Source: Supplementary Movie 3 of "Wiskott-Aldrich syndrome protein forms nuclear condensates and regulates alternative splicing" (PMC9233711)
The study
The authors use patient-derived and gene-edited human cells to examine what WASP, an actin nucleation factor, does in the nucleus. Part of the work uses a light-controlled (Cry2-based) system in live cells to test whether WASP, or parts of it, can phase separate.

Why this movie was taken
It is one of a set filming different WASP constructs under blue light. Here live HEK293 cells express only the predicted C-terminal intrinsically disordered region of WASP, fused to mCherry (red), the light-sensitive protein Cry2 and a nuclear localization signal. Blue light (488 nm) activates Cry2; red shows where the fusion protein is. Single-channel, single-panel confocal time-lapse on a Leica SP8 microscope at 37 °C. 21 frames; the printed clock runs from 00:00:00 to 00:02:00, read as 2 min, so about 6 s per frame. Scale bar 2 µm.

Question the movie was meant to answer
Does the distribution of the C-terminal WASP fusion protein change during blue-light activation, and if so, how, when and where?

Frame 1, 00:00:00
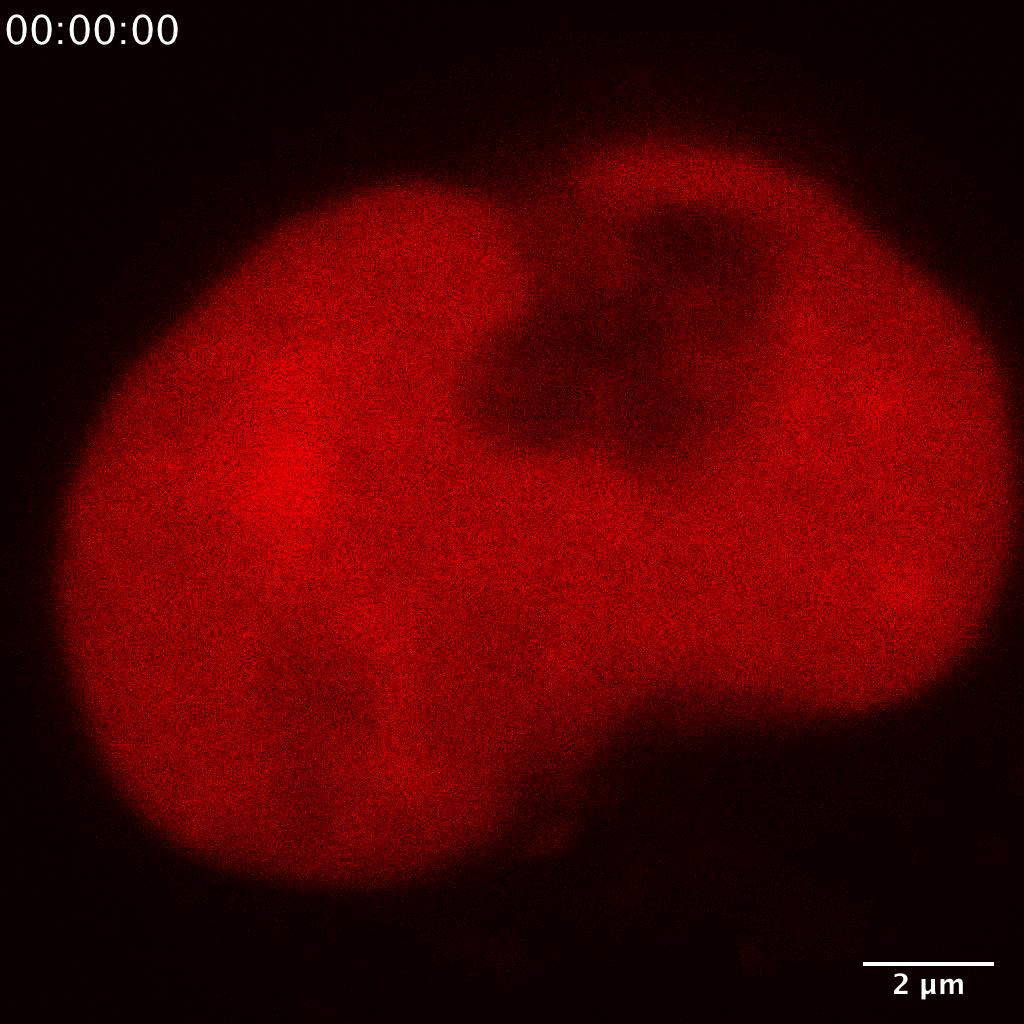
This is the nucleus of a single HEK293 cell, loaded with a fusion protein that joins WASP's C-terminal disordered region to mCherry, Cry2 and a nuclear localization signal. Full-length WASP normally relays signals to the Arp2/3 complex to nucleate branched actin. Its C-terminal part contains proline-rich and actin/Arp2/3-binding sequences, though the exact boundaries of this construct are not given. In other optoDroplet work, blue light makes Cry2 self-associate within seconds, raising the effective valence of the attached chain. If that chain makes enough weak contacts, the clusters grow into condensates; Cry2 alone usually clusters weakly. The experiment asks whether this region suffices without the rest of WASP.

At the start, the fusion protein is dispersed through the nucleoplasm, with mCherry filling the lobed nucleus and almost none in the cytoplasm, so import is working. It is depleted from a large, irregular territory beside the upper indentation, probably nucleoli, although a fold of the nuclear envelope could contribute, and more weakly from a patch in the lower left lobe. A few broad, soft-edged areas are modestly richer, perhaps reflecting looser chromatin or nuclear thickness. No compact, sharp-edged foci are present, so the protein appears mostly soluble or in assemblies too small to resolve.

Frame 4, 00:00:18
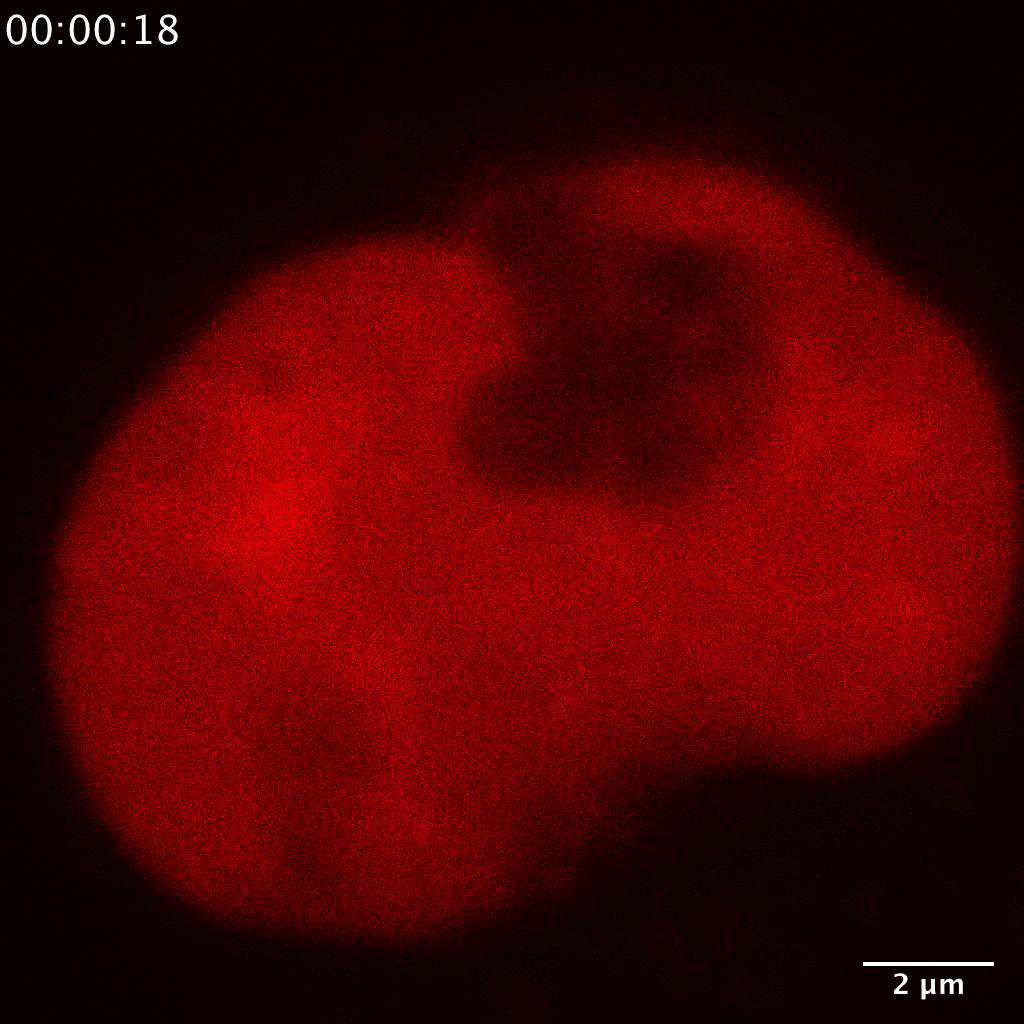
Eighteen seconds into the recording, the C-terminal fusion protein is still dispersed through the nucleoplasm, and no compact mCherry foci have appeared. Cry2 responds to blue light within seconds, so some self-association has probably begun, assuming illumination started with the movie. Any resulting oligomers remain too small to resolve, or the attached chain's contacts are too weak at this concentration to grow them into condensates. It is too early to exclude slow nucleation.

The nucleoplasmic signal falls by about 8% while its pattern is kept. That fits bleaching of mCherry better than redistribution of the fusion, although a small focus change could add to it.

The richer area in the left lobe keeps its diffuse edges and moves with the nucleus, so it is better explained by existing nuclear architecture or thickness than by a newly forming condensate. The protein-poor territories also persist, showing that the fusion has not entered them. A small, faint depleted spot has become discernible in the upper left lobe, perhaps a compact nuclear body or chromatin patch coming into focus.

Most of the nucleus shifts by 0.6–0.9 µm while its upper right rim moves only about 0.3 µm, suggesting mild deformation or a changed optical section along with cell or stage movement.

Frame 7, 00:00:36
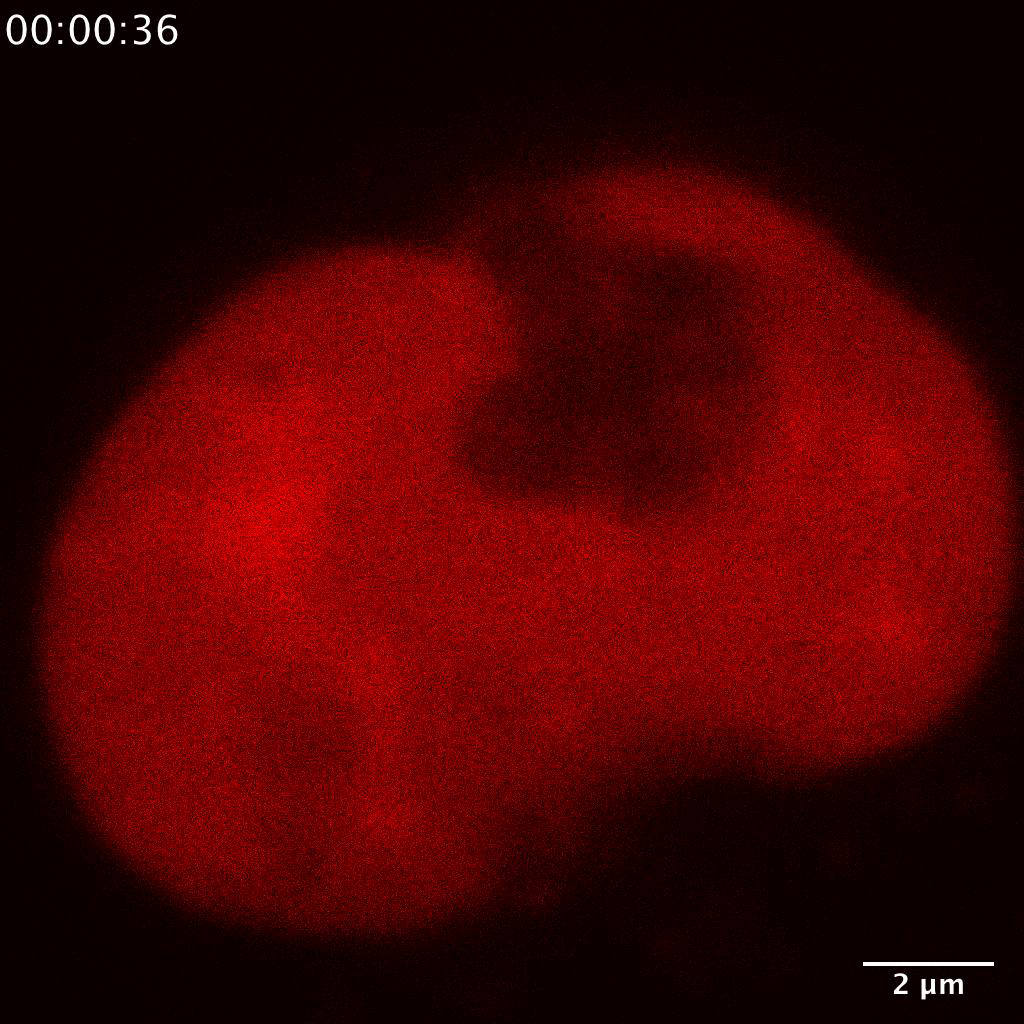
The C-terminal fusion protein remains dispersed through the nucleoplasm at 36 s, with no compact mCherry foci. In published optoDroplet experiments, self-associating disordered regions often form visible droplets within tens of seconds of blue light; a Med1 disordered region did so within 30 s, whereas mCherry-Cry2 alone formed none in 90 s (PMC8597291). If illumination began with the recording, the continued absence makes rapid condensation of this region less likely at this expression level. Submicroscopic Cry2 oligomers or slower nucleation remain possible.

Soft, modestly richer patches near the right margin and in the lower left lobe stand out slightly more, but they lack sharp edges and vary as the nucleus shifts. The protein-poor patch beside them in the lower left lobe keeps its depth, so protein has not been drawn out of it or into it. Together these changes fit a slightly different slice through chromatin and nucleoli better than local recruitment of the fusion. The small depleted spot in the upper left lobe persists and travels with the nucleus, supporting a real structure that excludes the protein, though its identity is unknown.

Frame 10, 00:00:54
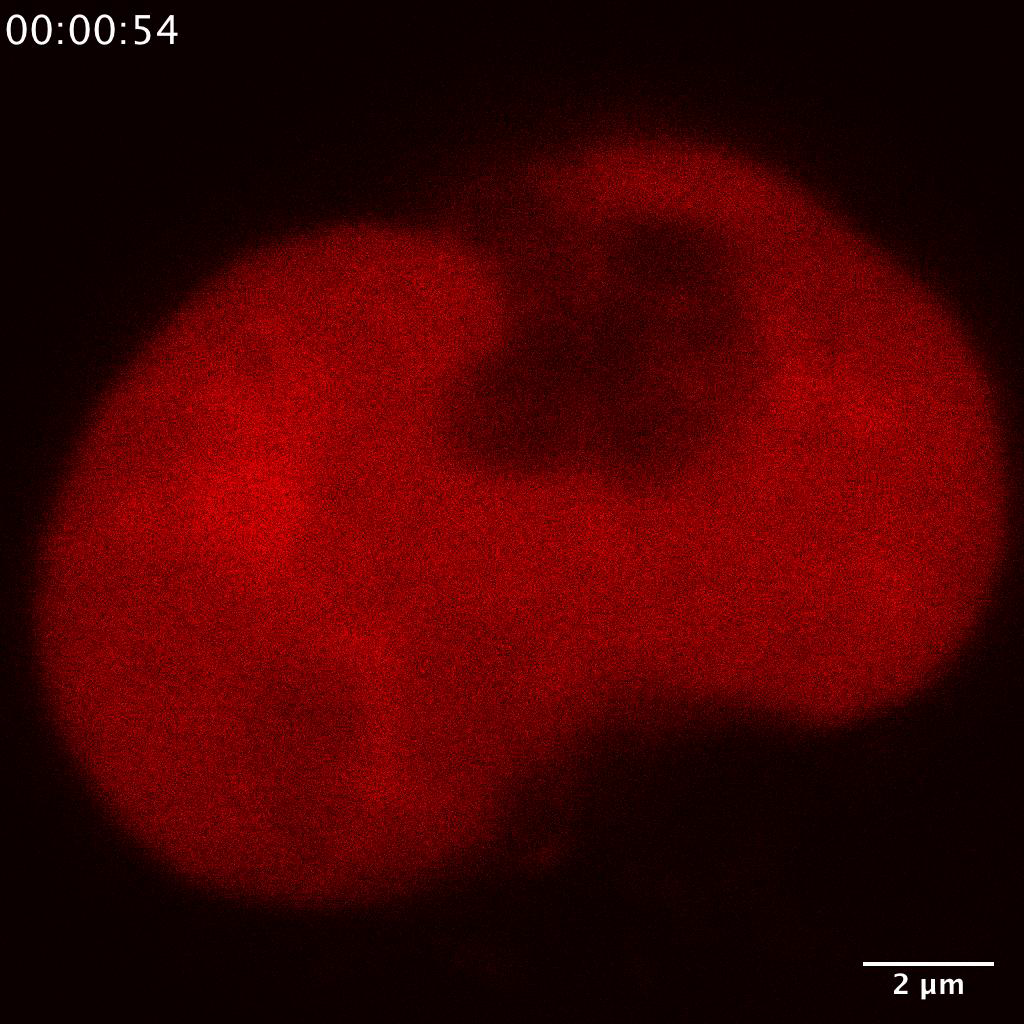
At 54 s the C-terminal fusion protein is still dispersed in the nucleoplasm, and mCherry has gathered into no compact foci. The soft, richer patch near the lower right margin has faded instead of sharpening. A growing condensate would be expected to draw in protein and gain a defined edge, so this supports the earlier view that such patches reflect nuclear architecture or the optical section. Nearly a minute without visible clustering further weakens the case for rapid condensation at this expression level. It does not rule out small Cry2 oligomers, and the frames alone cannot confirm that Cry2 was activated.

The large protein-poor territory keeps its boundary, and the small depleted spot in the upper left lobe again travels with the nucleus. The underside of the right lobe moves inward by 0.6–0.8 µm and the lower left lobe by about 0.45 µm in the same direction. Most of this is shared drift, but the outline and internal landmarks also turn together by about 1.5°, so the nucleus is rotating slightly as well.

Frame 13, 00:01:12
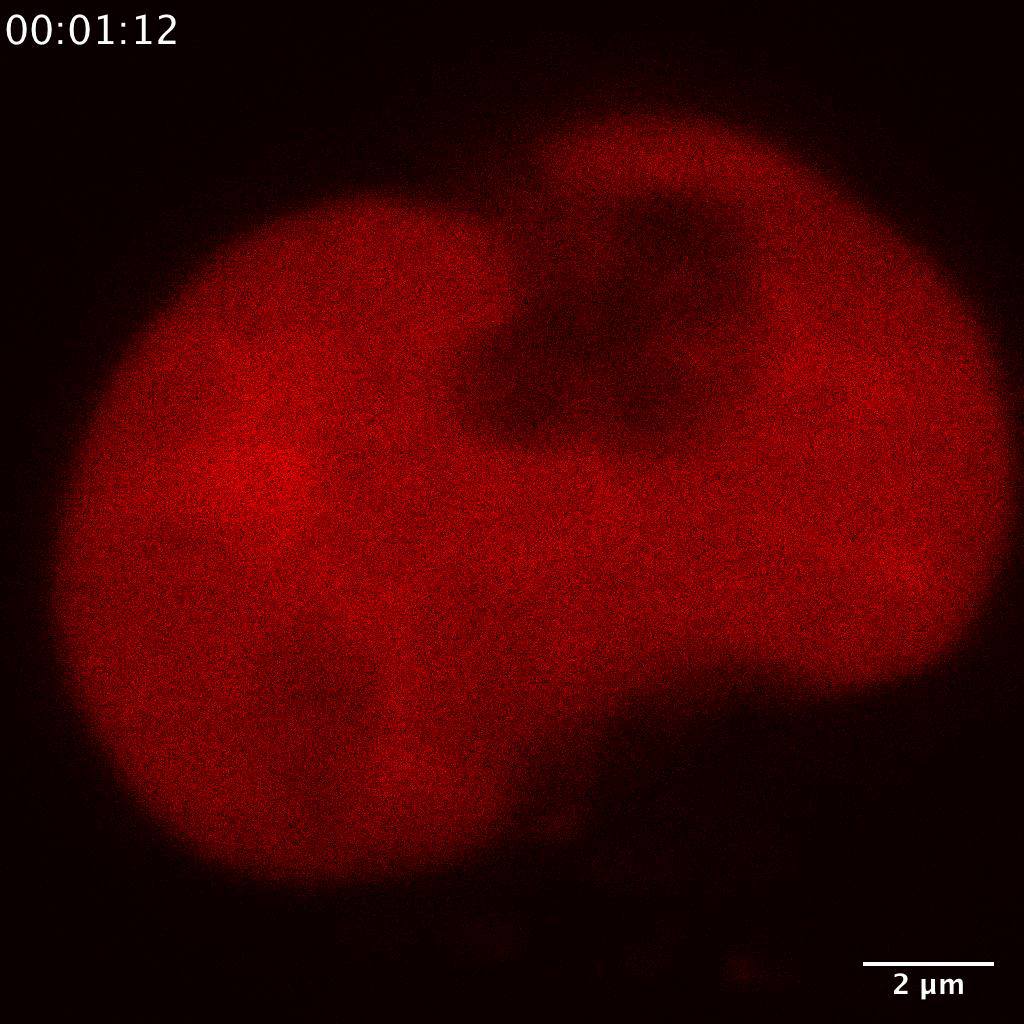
The C-terminal fusion protein still shows no visible condensation at 72 s: mCherry remains dispersed through the nucleoplasm, without compact foci or a cleared background around them. If blue light has been on throughout, any Cry2-driven assemblies have had more than a minute to grow yet are still too small to resolve. That makes weak contacts between these disordered chains, or a concentration below their threshold, more likely than slow nucleation, though a non-responding Cry2 cannot be excluded from this cell alone.

The soft patch near the lower right margin is faintly visible again, the protein-poor patch in the lower left lobe is unchanged, and the small depleted spot in the upper left lobe is no longer distinct. These piecemeal changes accompany another 0.3–0.6 µm of uneven nuclear displacement, so they probably reflect a changing optical section rather than redistribution of the fusion. The large excluded territory persists, showing that the protein still has not entered it.

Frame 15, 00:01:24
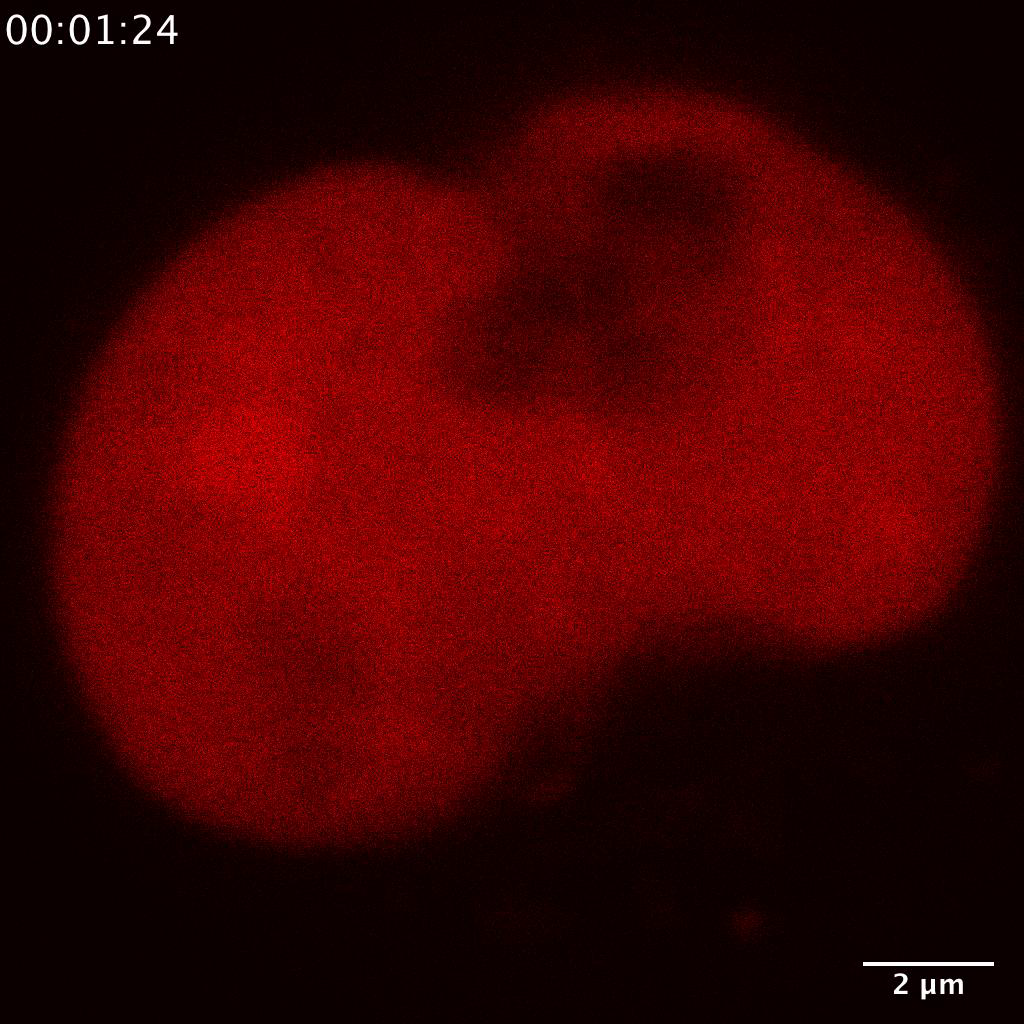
The C-terminal fusion protein remains dispersed through the nucleoplasm at 84 s, and mCherry still forms no compact foci. The soft patch near the lower right margin has become more diffuse, the opposite of a maturing droplet. The richer area in the left lobe likewise keeps its blurred border, so neither shows progressive recruitment of the chain.

The main change is in the excluded territory. The cleft beside the upper indentation now holds more mCherry, and the depletion is resolving into an upper pocket and a less even lower one. This fits a new optical section through two or more nucleoli next to a fold of the envelope, and strengthens the earlier suggestion that the fold contributes. Entry of the fusion into nucleoli is less likely, because the darkest cores persist.

The nucleus moves roughly 0.5 µm, fairly uniformly, and a faint cytoplasmic spot below it moves the same way by about 0.7 µm. Cell or stage drift probably explains most of the nuclear displacement, but the spot's longer path suggests some movement of its own.

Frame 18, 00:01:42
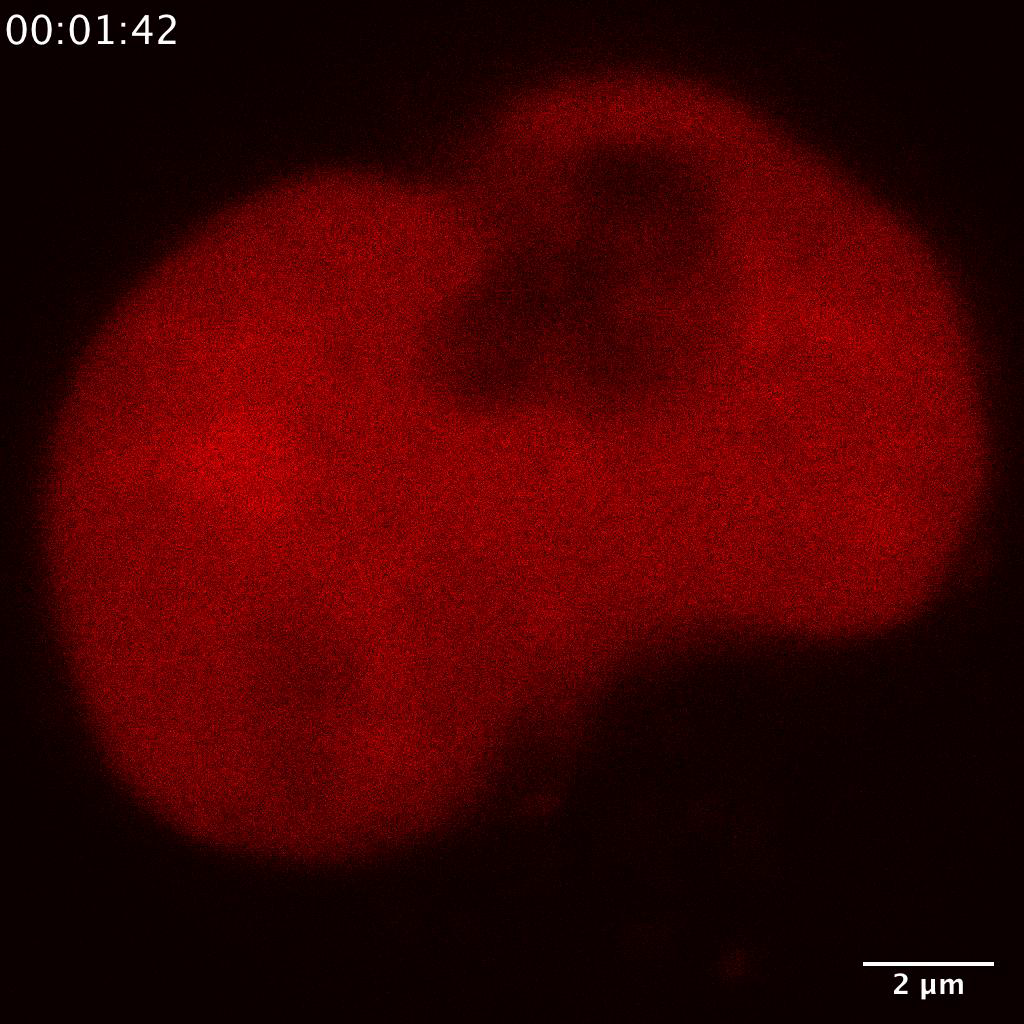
The C-terminal fusion protein is still dispersed through the nucleoplasm at 102 s, with no compact mCherry foci. The richer area in the left lobe stays broad and blurred, and the patch near the lower right margin fades again, so neither is steadily recruiting protein. At this expression level, blue light has therefore not driven this region into visible condensates, though unresolved oligomers or inactive Cry2 remain possible.

The depleted territory now looks more continuous again, with less mCherry bridging its upper and lower parts. This reverses the separation described at 84 s, which is therefore better read as a passing change of optical section than as lasting remodelling of nucleoli or entry of the fusion.

The right lobe rises about 0.2 µm while the left lobe sinks by a similar amount, and both shift slightly left. Uniform stage drift cannot produce opposite movements. The outline and internal landmarks turn together by about 2° with only 1–2% change in shape, so the nucleus is mainly rotating in the plane, perhaps under cytoskeletal forces that nothing here reports.

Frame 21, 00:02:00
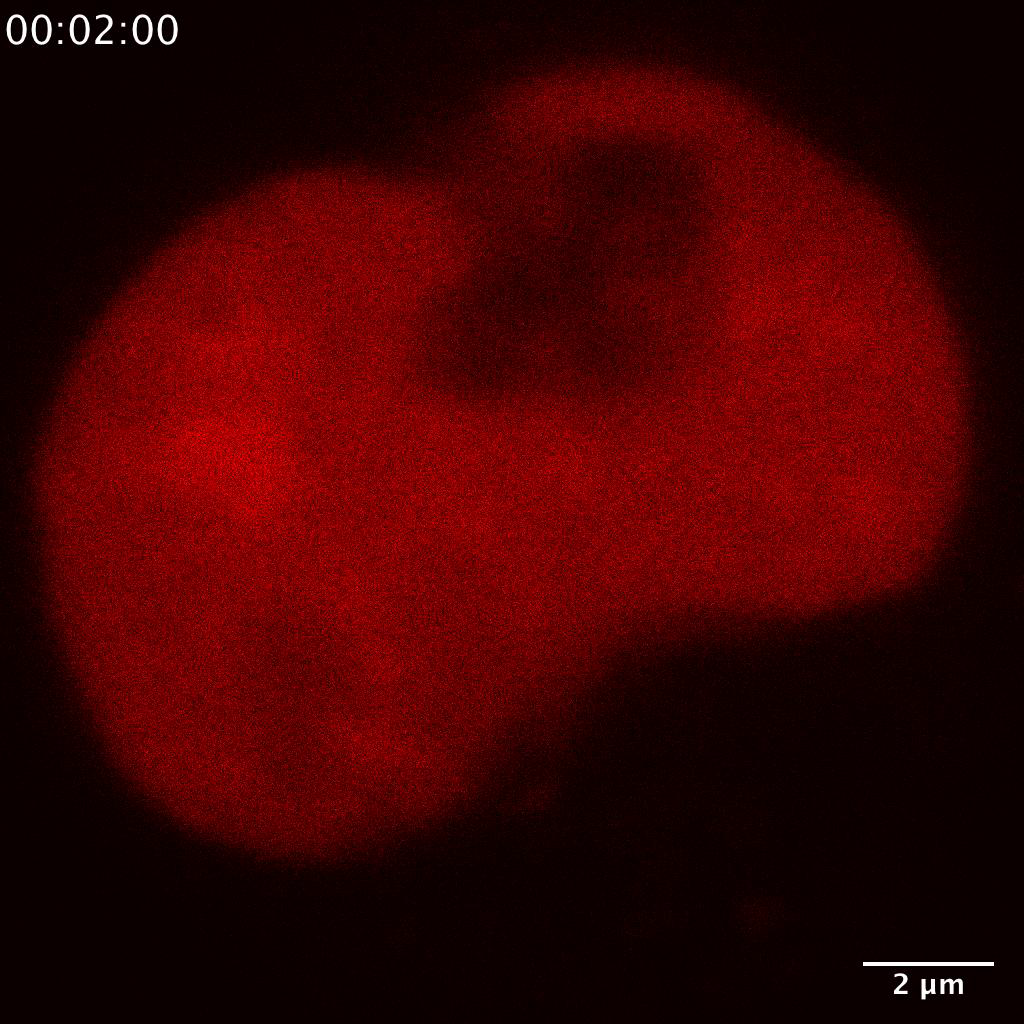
The C-terminal fusion protein ends the two-minute recording distributed as it began, dispersed through the nucleoplasm and shut out of the same large territory, with no compact mCherry foci. The nucleoplasmic signal is by now about a fifth dimmer than at the start, with its pattern kept, as expected from bleaching. The patch near the lower right margin brightens slightly, then softens again within seconds, and the richer area in the left lobe keeps the same contrast and blurred borders. Neither behaves like a growing condensate.

This disordered region, even when fused to Cry2, was therefore not sufficient for visible condensation here. In the same study's optoWASP movie, foci fill the nucleus within 3–6 s of the start, so absence over two minutes is not explained by a generally slow assay. Probably these chains attract each other too weakly at this concentration, and condensation might need other parts of WASP or binding partners. Expression in the two cells may differ, and Cry2 activation in this one is unproven.

The nucleus's right lobe retracts about 0.4 µm while its left lobe barely moves, consistent with a further rotation of about 1°. A faint cytoplasmic spot moves separately, about 0.8 µm toward the nucleus, perhaps a vesicle, so stage drift alone cannot explain the motion.

